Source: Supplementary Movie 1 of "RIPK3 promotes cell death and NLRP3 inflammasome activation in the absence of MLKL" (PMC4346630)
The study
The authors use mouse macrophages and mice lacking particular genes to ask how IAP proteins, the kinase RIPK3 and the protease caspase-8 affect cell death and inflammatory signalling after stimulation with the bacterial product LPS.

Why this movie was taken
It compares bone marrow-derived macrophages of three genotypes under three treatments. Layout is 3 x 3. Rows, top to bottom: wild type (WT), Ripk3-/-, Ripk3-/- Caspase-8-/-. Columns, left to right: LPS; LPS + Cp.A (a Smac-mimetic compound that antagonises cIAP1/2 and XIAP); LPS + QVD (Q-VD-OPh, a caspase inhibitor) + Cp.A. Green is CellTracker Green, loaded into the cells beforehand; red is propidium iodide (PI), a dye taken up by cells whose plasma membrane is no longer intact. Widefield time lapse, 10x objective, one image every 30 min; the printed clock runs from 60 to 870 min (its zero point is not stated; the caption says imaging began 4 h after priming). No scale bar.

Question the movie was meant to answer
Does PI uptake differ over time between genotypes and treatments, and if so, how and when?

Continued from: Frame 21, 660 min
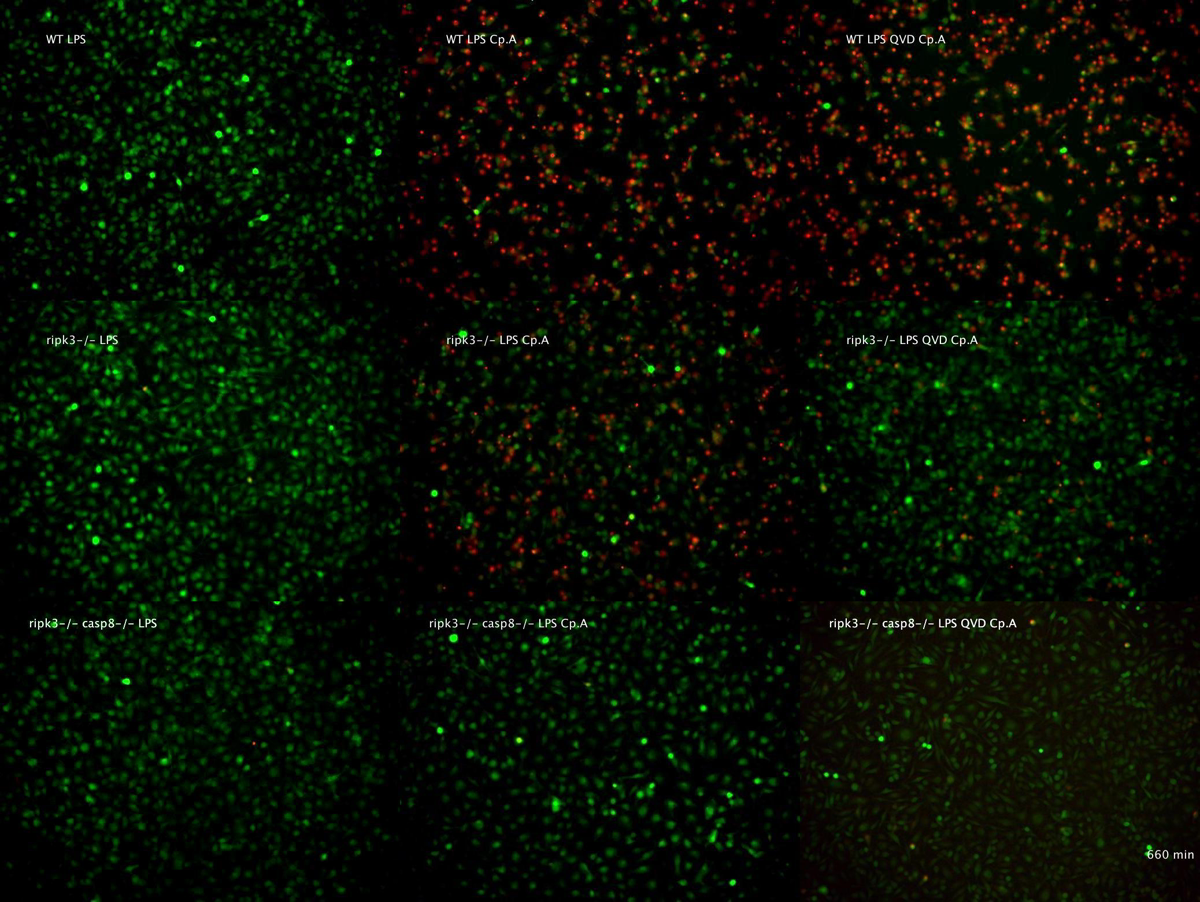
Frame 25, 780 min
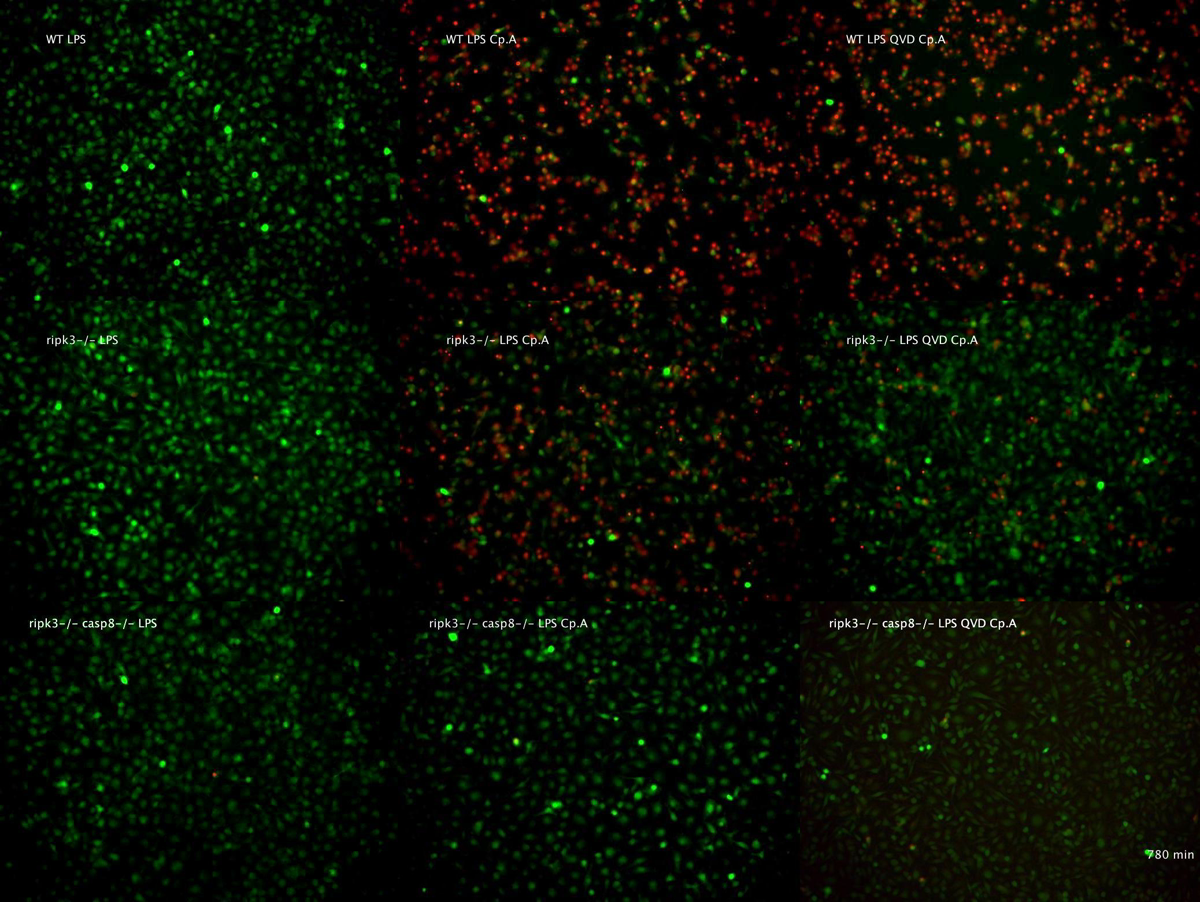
The two death programmes now diverge: the wild-type wave is running out of cells, while the slower Ripk3-/- death continues. In wild-type macrophages with QVD about 94% have ruptured and few are added. On Cp.A alone the remaining minority is still dying, with PI-positive cells rising from nearly four in five to almost nine in ten, so uninhibited caspases do not hasten the end. Corpses stay stained, clumped and almost still.

Ripk3-/- macrophages on Cp.A alone keep gaining PI-positive cells, from about 43% at 660 min to 52% at 780 min, and many neighbours still hold CellTracker. This steady recruitment suggests that cells enter the caspase-8 route asynchronously, with no sign that a sensitive group has been used up. With QVD, PI-positive Ripk3-/- cells rise from about 15% to 19%, so caspase inhibition still protects most of them but the leak is also continuing.

Double-knockout macrophages on Cp.A remain intact. Those also given QVD stay attached and spindle-shaped and gain no PI-positive cells despite the haze, which makes general drug toxicity a weaker explanation for the Ripk3-/- leak with QVD. LPS-only macrophages exclude PI; wild-type and Ripk3-/- cells keep moving, while double knockouts move little.

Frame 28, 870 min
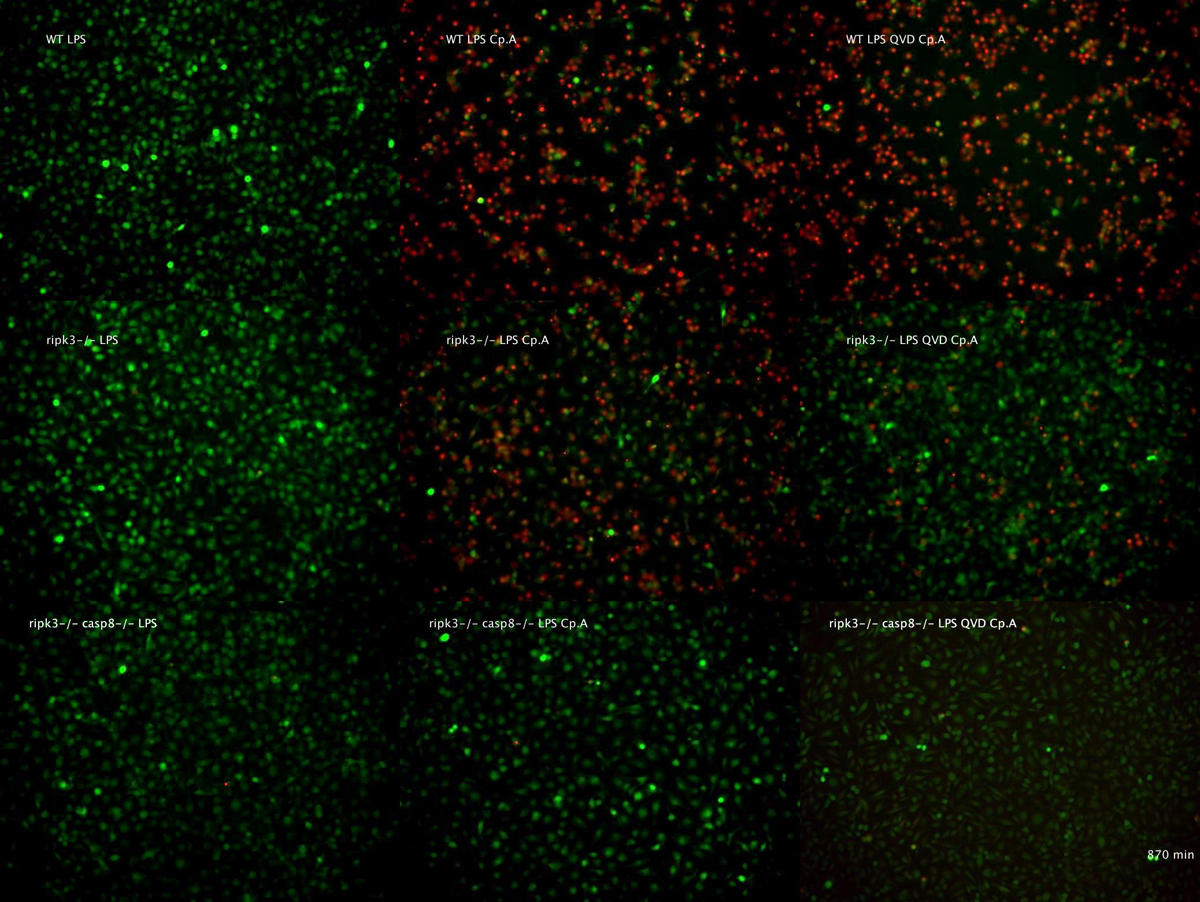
By 870 min the wild-type wave has finished, but Ripk3-/- macrophages are still dying. Wild-type cells without IAP protection are a field of PI-stained corpses, about 90% on Cp.A alone and 94% with QVD, so blocking caspases never slowed their RIPK3-dependent lysis.

Ripk3-/- macrophages on Cp.A alone rise from about 52% to 60% PI-positive over these 90 min, although slightly softer focus would tend to hide faint nuclei, and the rest still retain CellTracker without PI. The slower route has therefore not levelled off within the recording, and PI cannot exclude apoptosis among the intact cells. With QVD, PI-positive Ripk3-/- cells creep up to about 21% and remain a minority.

Double-knockout macrophages on Cp.A, with or without QVD, still exclude PI almost completely, so losing caspase-8 as well as RIPK3 removes the late death. This supports necroptosis first, with caspase-8-driven death as the slower alternative, although neither MLKL nor caspase activation is measured here. LPS-only macrophages remain intact: wild-type and Ripk3-/- cells are still motile, while the double knockouts are rounder and nearly stationary without losing their membranes. LPS without IAP antagonism is not lethal over this period.

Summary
LPS activates macrophages through TLR4. From other work, IAPs then keep RIPK1 signalling pro-survival, and antagonising them opens RIPK3-MLKL necroptosis and caspase-8-driven apoptosis. At 60 min nearly all cells in every well exclude PI. By 150 min about one wild-type cell in eight has ruptured on Cp.A, with or without QVD. QVD-treated cells then run ahead: about 46% against 37% at 270 min, 70% against 57% at 450 min, and 90% against 78% at 660 min. By 870 min 90% or more have lysed in both wells, leaving clumped, immobile corpses.

Ripk3-/- macrophages on Cp.A stay near baseline until about 270 min, then rise steadily to about 8% PI-positive at 360 min, 22% at 450 min, 43% at 660 min and 60% at 870 min, without a plateau. QVD delays and limits this: about 3% at 450 min, 15% at 660 min and 21% at 870 min, still rising slowly. Double-knockout cells on Cp.A, with or without QVD, and all LPS-only wells remain largely intact throughout. The simplest reading is fast necroptosis in wild-type cells, with slower caspase-8-driven death, probably apoptosis and later rupture, when RIPK3 is absent.

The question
Yes, PI uptake differs in timing and extent. Wild-type cells on Cp.A rupture early and almost completely, and QVD speeds this if anything (150, 270 and 660 min). Ripk3 loss delays PI uptake by roughly 270 min, judged by when 10% or 25% of cells are positive on Cp.A, and reduces it (270, 450 and 870 min). QVD delays it by about 200 min more in these cells and reduces it further (660 and 870 min). Loss of caspase-8 as well nearly abolishes it (870 min). LPS alone causes almost none.

The movie answers the kinetic question clearly but the mechanism only partly. PI marks rupture, not its cause; MLKL, gasdermin and caspase activity are not measured, and each condition is one field. The percentages are approximate counts of visible cells. The double-knockout QVD well is hazy, but new PI-positive nuclei would still be visible in it.

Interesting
First, wild-type cells die beside intact neighbours without an advancing front, and intact cells keep rupturing at a steady or slightly rising rate until few remain. This suggests that each cell reaches the threshold at its own time, without a large resistant group. The pattern is clear; the cause is a guess. Single-cell tracking with an MLKL or RIPK3 reporter, with and without TNF blockade, would test it.

Second, some Ripk3-/- cells take up PI late despite QVD, while double-knockout cells given the same drugs do not. Caspase-8 is therefore probably needed, through residual activity or as a scaffold. I am fairly sure of the increase and less sure of its cause. A QVD dose series with a caspase-activity reporter, compared with catalytically inactive caspase-8, would separate them.

Third, wild-type corpses come to touch one another and gaps open between them in both Cp.A wells, while LPS-only cells stay evenly spaced. Cell number hardly falls and corpses barely move at the end, so rounding and loss of spread edges is more likely than corpses washing away. I am fairly sure of the clumping and unsure of its cause. Replicate wells imaged more often, with an adhesion or actin marker, would test this.

